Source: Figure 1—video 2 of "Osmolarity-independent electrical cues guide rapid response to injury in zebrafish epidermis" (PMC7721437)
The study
The authors tear the tailfin skin of living, anaesthetised zebrafish larvae, 3 days post fertilization, with a fine glass needle ("laceration"). They film the basal cells of the two-layered epidermis and ask which cues from the surroundings tell these cells that the tissue is injured.

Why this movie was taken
It is part of the basic description of the laceration wound, at the level of one cell. LifeAct-EGFP (shown in grey), which labels filamentous actin, is expressed mosaically in basal cells (TgBAC(∆Np63:Gal4) larva injected with a UAS:LifeAct-EGFP plasmid at the 1-cell stage). The cell filmed is surrounded by other basal cells that do not express the marker and so look dark. Single panel; each frame is a maximum-intensity projection of a spinning-disk confocal stack. The wound is to the right, made about 1–2 min before filming. The printed clock runs from 0.00 to 19.67 min, with about 20 s between distinct frames. Scale bar 20 µm.

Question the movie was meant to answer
What happens to the actin distribution, outline, shape and position of a single basal cell in the minutes after a nearby wound?

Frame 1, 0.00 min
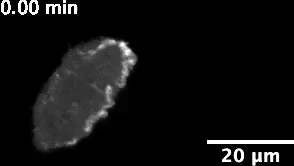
The filmed cell is a basal keratinocyte in the deeper layer of the larva's two-layered epidermis, lying between the superficial cells and the basement membrane. In intact skin, basal cells are held in a sheet by cell-cell junctions and to the matrix by integrin-based adhesions. After injury they can crawl to help cover the gap, typically by polymerising branched actin at a leading edge while myosin contraction helps bring up the rear. Tearing the skin can present several cues at once, including lost neighbours, altered tension and exposure to the dilute outside medium; the study asks which of them the cells read as injury. LifeAct reports where filamentous actin is concentrated. The dark space around this cell should be unlabelled neighbours, so their behaviour is hidden.

One to two minutes after the tear, the cell already has asymmetric actin: a dense, scalloped, locally interrupted band lines its wound-facing side and continues around one end, while the opposite margin is only faintly labelled. This probably reflects early protrusive assembly toward the wound, although folded or overlapping membrane could also brighten a projection. The cell is still elongated, roughly 30 by 15 µm, with its long axis oblique to the wound direction. Without a pre-wound frame, neither its polarity nor its shape can be attributed to injury, and one frame cannot show migration.

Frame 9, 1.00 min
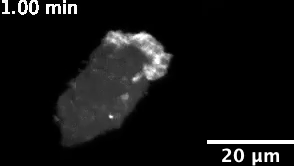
The cell is consolidating its actin into a single front at one end and shifting toward the wound. The patchy band along its wound-facing flank first shortens, then fades by about 0.67 min, leaving only small spots, while LifeAct around the leading end thickens into a broad, mottled, lobed cap. This looks like branched actin building a ruffling lamellipodium while weaker protrusive sites lose out, perhaps through competition for actin subunits and for Rac and Arp2/3 activity; neither is measured here. So the flank actin seen earlier was a transient site, not the established front.

The leading tip advances steadily, about 8 µm in the minute, and the rear follows by roughly 5 µm, starting more slowly. The expanding actin-rich front supports active crawling, but with neighbours unlabelled, part of this displacement could be the whole sheet being carried toward the wound. The cell stays elongated, its long axis still oblique to the wound direction.

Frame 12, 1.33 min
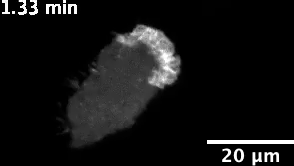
The cell is now translocating as a unit: its rear moves about 2–3 µm and its actin-rich front about 2 µm toward the wound in 20 s, and its centre moves nearly 3 µm, roughly 8 µm/min, its fastest so far. The earlier lag at the back has gone. Short, thin LifeAct-positive spikes now project from the trailing flank. They are probably retraction fibres, membrane tethers left at adhesions to the matrix or neighbours as the margin pulls away. Some seem to extend from small nubs seen earlier, which stay nearly in place while the cell edge moves past them. That favours movement relative to anchored surroundings over pure passive carriage by the sheet, though wound-ward tissue pull could still contribute.

The front remains a lobed cap with a mesh-like texture, thinning at its shoulder on the trailing side, while the remaining flank spots disappear. Protrusive actin is thus increasingly confined to the wound-facing end, consistent with stabilising polarity. Myosin contraction may be helping detach the rear, but it is not labelled.

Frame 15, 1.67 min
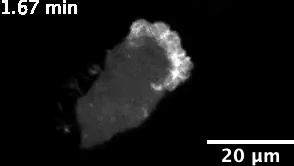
The cell is pulling free of its attachments behind while its actin front keeps pushing toward the wound. The LifeAct-positive tufts on the trailing side hold almost the same positions as 20 s ago, but the margin has moved on by about 2 µm, leaving dark gaps of up to 3 µm. They are probably the ends of retraction fibres, either torn off or joined by tethers too thin to detect. Because they stay put, the case for crawling over an anchored substrate is stronger, although neighbours could also hold them. The trailing margin is now angular and slightly concave between corners, as expected if tension draws it in between its last adhesions.

At the front, the cap advances about 2–3 µm and breaks into rounder lobes, suggesting ruffling with local variation in assembly. LifeAct fades from its trailing shoulder, and a small arc is left behind at its wound-side base, probably a collapsing ruffle. A faint spot on the wound-facing flank shows that weak actin assembly there is not completely silenced.

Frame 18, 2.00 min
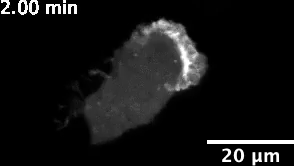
The cell is sorting its front into two zones while it keeps crawling toward the wound. LifeAct now concentrates in a nearly continuous arc, about 12 µm long, where the cap meets the cell body, with a dimmer lobed veil ahead of it. The arc is probably dense actin gathered at the base of the lamellipodium by retrograde flow or contraction, although overlapping ruffles would also brighten it in projection. The dimmest, smoothest lobe is the one reaching furthest toward the wound, suggesting newly extended, thin, sparsely filled protrusion; a bleb is possible. The front advances about 3 µm and the rear about 2 µm.

Behind, thin threads now link some tufts to the retreating margin. At least some are therefore still-attached retraction fibres, not torn-off ends, and they stretch as the cell leaves. The small arc at the cap's wound-side base has moved forward and rejoined the cap, so my reading of it as an abandoned, collapsing ruffle looks wrong. The wound-facing flank spot has faded.

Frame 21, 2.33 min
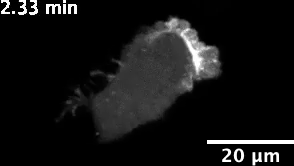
The cell is narrowing its strongest actin assembly to the wound-facing part of its front while it keeps crawling. LifeAct dims along the trailing shoulder, and the basal arc sharpens into a straighter, thinner band that widens to a wedge behind the most advanced lobes. The arc has moved about 2–3 µm toward the wound, keeping pace with the cell body. Retrograde flow alone would not carry it forward, so it is probably pulled along or continually rebuilt at the body–protrusion boundary.

Ahead of it, the veil has resolved into rounded lobes, the largest 3–4 µm across, with dim interiors and brighter rims. This strengthens the bleb-like reading: pressure may push membrane off the cortex before actin reassembles beneath it, though curled ruffles could look similar. A notch now sets off the smaller lobe at the cap's wound-side base.

The front gains about 3 µm and the rear slightly under 2 µm. The retraction fibres hold nearly still behind, still tethered to the margin.

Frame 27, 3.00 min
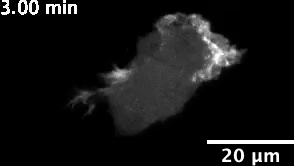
The cell is replacing its rounded front lobes with a pointed, actin-rich protrusion while it drags its rear attachments forward. The two largest lobes give way to a wedge with a bright internal streak, then to a mottled tip about 6 µm further toward the wound; the rear advances about 4 µm. Such a tip suggests actin-driven extension or folding ruffles, weakening the bleb reading here, although blebs can refill with actin and one smooth, dim lobe persists beside it. The basal band breaks into patches bent toward the tip, while lobed actin spreads back along the wound-facing base and brightens at the far end of the cap. The narrowing I described was therefore temporary.

Despite the long tip, the cell's centre has slowed to about 5 µm/min from a peak near 8. Its projected area is now about a quarter larger than at 0 min, so the cell has been spreading as well as travelling; flattening or swelling could both do this.

Behind, the previously stationary fibres shift about 2–4 µm forward, so their anchors are probably slipping or releasing. Two neighbouring fibres converge into a dense LifeAct tuft, perhaps through actomyosin contraction or bunched membrane; new actin assembly is also possible.

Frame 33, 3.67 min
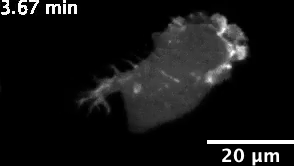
The cell's leading tip stalls while its body keeps moving, so the body catches up with its own protrusion. The tip gains almost nothing, whereas the basal actin band and the rear each advance about 3–4 µm. The wedge first compacts into a dense LifeAct patch, then gives way to separate rounded lobes, some dim inside. The point was therefore transient. These lobes look like the earlier bleb candidates, but they form where actin was already dense and the tip does not push outward as they appear, so curled or folding ruffles fit at least as well. Assembly at the tip is probably now offset by retraction or folding. The far end of the cap also dims, while the wound-side base becomes a distinct bright patch with a dim veil.

Behind, the dense tuft spreads into a branched tail that merges with the older fibres and is drawn forward about 2 µm, consistent with slipping anchors.

LifeAct spots also appear across the cell body; most fade within 20 s, but a short rod persists and lengthens to about 5 µm. It may be an actin bundle or a surface fold; the projection hides its depth.

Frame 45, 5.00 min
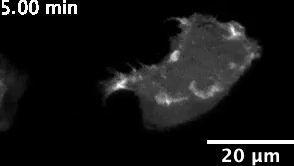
The cell is moving its strongest actin assembly away from its leading cap and is losing speed: its centre now travels at about 2 µm/min, a quarter of its peak. The tip gains about 3 µm, then stops in the last 20 s as its lobes shrink and dim, while the rear corner follows by about 3.5 µm. The wound-side base patch leaves the margin and becomes a curved band over the cell body. A second patch, faint at 4.00 min, brightens and drifts 2–3 µm toward the wound-facing flank. Such moving, changing bands suggest travelling actin assembly, as in dorsal ruffles or cortical waves, more than the fixed bundle I considered earlier.

The trailing flank bows inward between a new hooked retraction fibre at the cap's far end and the old tail, which shortens and moves about 5 µm as its anchors yield. A persistent LifeAct focus on this flank may mark contraction or local assembly.

A second labelled cell enters from behind, its edge moving about 6 µm woundward, at least twice as fast as the filmed cell now moves. The two cells are therefore not being carried together at one speed. Tissue pull could still act on either, and the new edge could simply be protruding.

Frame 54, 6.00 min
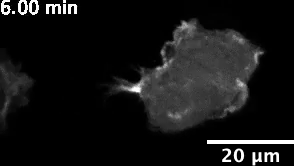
The cell is losing its single front: already slowed, it now creeps about 1 µm woundward in a minute and instead pushes out both flanks, becoming broader and rounder. Because most of its speed was gone before the flanks bulged, the sideways protrusion cannot be what first slowed it. The two LifeAct bands over the body join by 5.33 min into a scalloped line that sweeps toward the wound-facing flank. The part nearer the cap reaches the margin, and about 4–5 µm of new lobe bulges out there with an actin-rich rim; the other part breaks up and fades. This strengthens the travelling-wave reading and suggests that a wave reaching the edge can start a protrusion.

On the trailing flank, the LifeAct focus spreads along the margin, then lobes extend about 2 µm away from the wound. One becomes a ring: it starts as an actin-dense bulge and its centre darkens only later, which favours an actin-driven ruffle over a bleb. The focus thus preceded protrusion, making local assembly likelier than contraction. Meanwhile, the old cap dims and its tip barely gains ground. The rear advances only about 1 µm as its tail compacts into a dense stalk, consistent with fibres bundling under tension.

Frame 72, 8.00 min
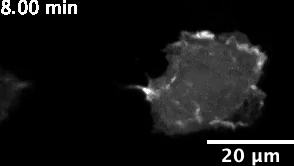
The cell is spreading and rounding in place, with actin assembly distributed around its edge instead of driving one front. Its body shifts only about 2 µm woundward. The flank lobe grows another 4 µm or so, mostly by 7.00 min, into a dim, actin-rimmed veil, while the old cap's far end draws in about 3 µm, so the oblique long axis is largely lost.

The band remaining over the body splits. One part reaches the rear margin by 6.67 min and spreads into a thin rim, and by 7.67 min LifeAct lines much of the perimeter. No large lobe forms at the rear, so a wave reaching the edge does not always trigger protrusion. By 8.00 min LifeAct concentrates in a few margin patches, including the wound-facing shoulder, perhaps competing sites.

The tail narrows to one main thread and its dense base moves about 2 µm forward, consistent with slipping or released anchors. The second cell's pointed process extends, then withdraws, so its earlier advance was probably partly protrusion.

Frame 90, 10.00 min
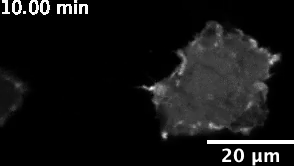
The cell is probing in several directions at once without committing to a front, so it creeps only about 1–2 µm woundward in two minutes. The LifeAct patch on its far end pushes out a pointed lobe of about 2 µm within 20 s. The patch on the wound-facing shoulder also extends about 2 µm by 8.67 min, breaks into clumps and collapses by 9.00 min, and a small tip protrudes there again by 10.00 min. Margin patches therefore tend to precede protrusion, but their short life suggests weak adhesion or quickly ended actin assembly. Simultaneous growth at two sites weakens my idea that they compete for dominance.

The dim flank veil barely advances, and its actin rim becomes patchy. The rear is still tethered: fine retraction fibres appear along the trailing flank, and from 9.33 min a bright spot persists at the rear corner, probably an adhesion or membrane remnant. By 10.00 min LifeAct lines the concave trailing margin, which could reflect tension or renewed assembly.

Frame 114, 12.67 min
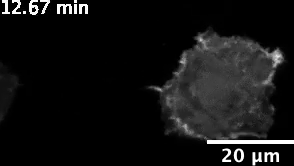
The cell has nearly stopped travelling and is becoming rounder as it evens out its margin, moving only about 1 µm woundward in 2.7 min. At the wound-facing shoulder, the LifeAct patch thickens into a dense focus by 11.33 min and is still there at 12.67 min, so not every margin patch is short-lived, as I suggested. A fine, probably filopodial spike projects beside it for about a minute. Yet the tip gains only about 1 µm, so assembly there is probably offset by retraction, folding or an anchored edge.

Just below, a hooked lobe with a dim interior curls outward and fills the notch beside the flank veil, while the cap's far end draws in about 2 µm. The concave trailing margin first loses LifeAct and straightens, then regains it as small outward bumps, favouring renewed assembly over tension.

Inside the cell, a dim crescent opens between the trailing margin and a smooth, rounded centre. The cell is probably thinning there, leaving its thick, nucleus-containing middle to stand out; a surface fold or fluid pocket is also possible.

The rear is slowly letting go: its bright corner spot is gone by 11.33 min, and the tail thins to one thread. The second cell's edge withdraws slightly, giving no sign of continued sheet advance.

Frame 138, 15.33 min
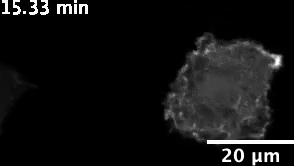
The cell has lost its tail yet still does not travel, so that tether was probably not what limited migration. The remaining thread shortens from about 13 min and is gone by 14.67 min, but the rear gains only about 1 µm and the wound-facing tip essentially nothing, pointing to weak net protrusion or resistance elsewhere.

The wound-facing flank is giving up ground. Its hooked lobe fades by 13 min, reopening the notch, and LifeAct then forms an arc at the base of the dim veil. After 14.33 min the veil crumples and its edge draws back about 1 µm, consistent with contraction or retrograde flow outpacing assembly. Another arc under the shoulder appears briefly near 14 min, probably a dorsal wave or fold.

The shoulder focus weakens, then returns as a compact spot by 15.33 min without advancing: assembly recurs there, or contraction gathers actin. The cap's far end raises a small, dim-centred lobe, probably a bleb or ruffle.

The second cell extends a thin process about 4 µm woundward, so local protrusion continues there.

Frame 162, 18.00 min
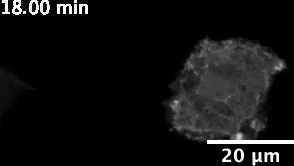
The cell is still remodelling its edge without recovering a stable front, and its body makes almost no headway, less than 0.5 µm woundward in 2.7 min. At the wound-facing shoulder, the dense LifeAct focus pushes the tip out about 1 µm by 16.00 min, then disperses into small clumps. The tip slips partly back, and a weaker focus re-forms by 17.33 min. Brief assembly therefore still drives protrusion here, though it is not sustained or anchored well enough to move the cell.

The flank veil is losing ground, its edge drawing in about 2 µm. Its interior darkens while a LifeAct-lined concave boundary sharpens at its base, and by 18.00 min its rim has condensed into a clump and a separate bright spot. Contraction or retrograde flow is probably folding a thin protrusion inward. The far-end lobe also collapses, leaving a small tuft.

The dim areas around the smooth centre do not spread, but they divide into patches outlined by thin LifeAct lines, perhaps surface folds or pockets. The rear actin edge draws in, leaving a faint fringe. The second cell's process broadens at its base without advancing.

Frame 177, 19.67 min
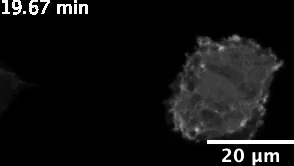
The cell ends the movie much as it has been for minutes: rounded, nearly stationary, and turning over actin in short-lived patches around its edge.

At the flank veil, the clump and bright spot have largely dispersed by 19.00 min. The concave LifeAct boundary at its base straightens and shifts outward by roughly 1–2 µm, and new spots form there by 19.67 min. The veil does shrink to a narrow, dim strip, but partly because the cell body refills that corner from behind. Inward folding alone, as I suggested, does not explain its loss, and the inward pull was probably temporary.

Assembly also flares along the old cap, first as a short band near the shoulder, then as small lobes at its far end and middle, while the shoulder tip slips back about 1 µm. The trailing-side clump spreads into a line along the margin.

Actin assembly clearly continues, so what has been lost is probably its polarity and coupling to traction. Fading wound cues or resistance from unseen neighbours could explain this; the movie cannot separate them.

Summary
Basal keratinocytes move toward a wound by assembling actin at a leading edge, gripping the matrix and releasing the rear. At 0 min the filmed cell is elongated, with LifeAct along its wound-facing flank and one end. By 1 min the flank band has faded and a broad, probably branched, actin cap dominates. The cell's centre peaks near 8 µm/min at about 1.3 min and travels about 14 µm by 2 min, stretching probable retraction fibres behind it, and about 25 µm by 5 min. Its projected area grows by about a quarter in the first 3 min, so it spreads as it travels.

It slows gradually from about 2 min, to about 2 µm/min by 4–5 min, while the cap fluctuates and actin bands cross the body. Around 6 min one band reaches the wound-facing flank as a lobe emerges there; protrusion on both flanks then broadens a cell that has already lost most of its speed. From 8 to 19.67 min LifeAct flickers in mostly short-lived patches around a rounded perimeter, with only about 4 µm of further net movement and almost none after 12 min. The area peaks near 11 min, then falls back to perhaps 15–20% above its start. The last tail thread disappears by 14.67 min without restoring travel. Loss of stable polarity or traction, fading cues or crowding by unseen neighbours could explain the arrest.

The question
Partly answered. After the wound, actin shifts from a flank-and-end band (0 min) to a concentrated wound-facing cap (1–3 min), then to bands over the body (5 min) and scattered margin patches (10–19.67 min). The outline goes from smooth-sided with a lobed front and trailing fibres to irregular all round. The shape changes from oblique and elongated, about 32 × 16 µm, to nearly round, about 27 × 22 µm. The cell moves about 33 µm woundward, some 26 µm of it before 6 min.

These changes are clear for this cell. With no pre-wound frame, unwounded control or visible neighbours, this movie alone cannot show that wounding caused them, or separate crawling from sheet movement. Other evidence helps: unwounded larval keratinocytes carry even actin around their edges, and in burned fins Arp2/3 inhibition impairs lamellipodia and early migration (PMC11361710). In another laceration movie from this study, with most basal cells labelled, cells near the wound form their own wound-facing actin fronts, move together at up to 8–9 µm/min and slow to about 1 µm/min or less by 15 min. The filmed cell's polarity, speed and arrest are therefore probably part of a shared response.

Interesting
1. Actin bands travel over the body (4–8 min). One reaches the flank as a lobe emerges; another reaches the rear with no large lobe. They could be cortical waves that redirect protrusion, or dorsal ruffles. In crawling microglia, dorsal waves instead run from the front toward the cell centre (PMC6705860). Confident of movement, unsure of mechanism. Test: fast volumetric imaging with a membrane marker and Arp2/3 or Rac reporters, plus Arp2/3 inhibition.

2. Actin turnover outlasts migration, and losing the tail does not restart it. The cell slows before its flanks protrude, so sideways protrusion is unlikely to be the first cause. Polarity or traction may fail before assembly does. Confident in the observation, tentative on cause. Test: image labelled neighbours, adhesion and myosin reporters; make a second wound after arrest to see whether the cell repolarises.

3. The cell's area rises early, and rounded, dim-centred lobes with LifeAct rims recur. Flattening, or swelling in dilute medium, could enlarge the area. Some early front lobes look dim before their rims brighten, as blebs would; the trailing-flank ring starts actin-dense and clears later, as a ruffle would. Blebbing need not mean swelling: in zebrafish germ cells blebs form without a change in cell volume (PMC6391022). Low confidence in mechanism. Test: membrane and volume markers at faster intervals, then isotonic medium or myosin inhibition.

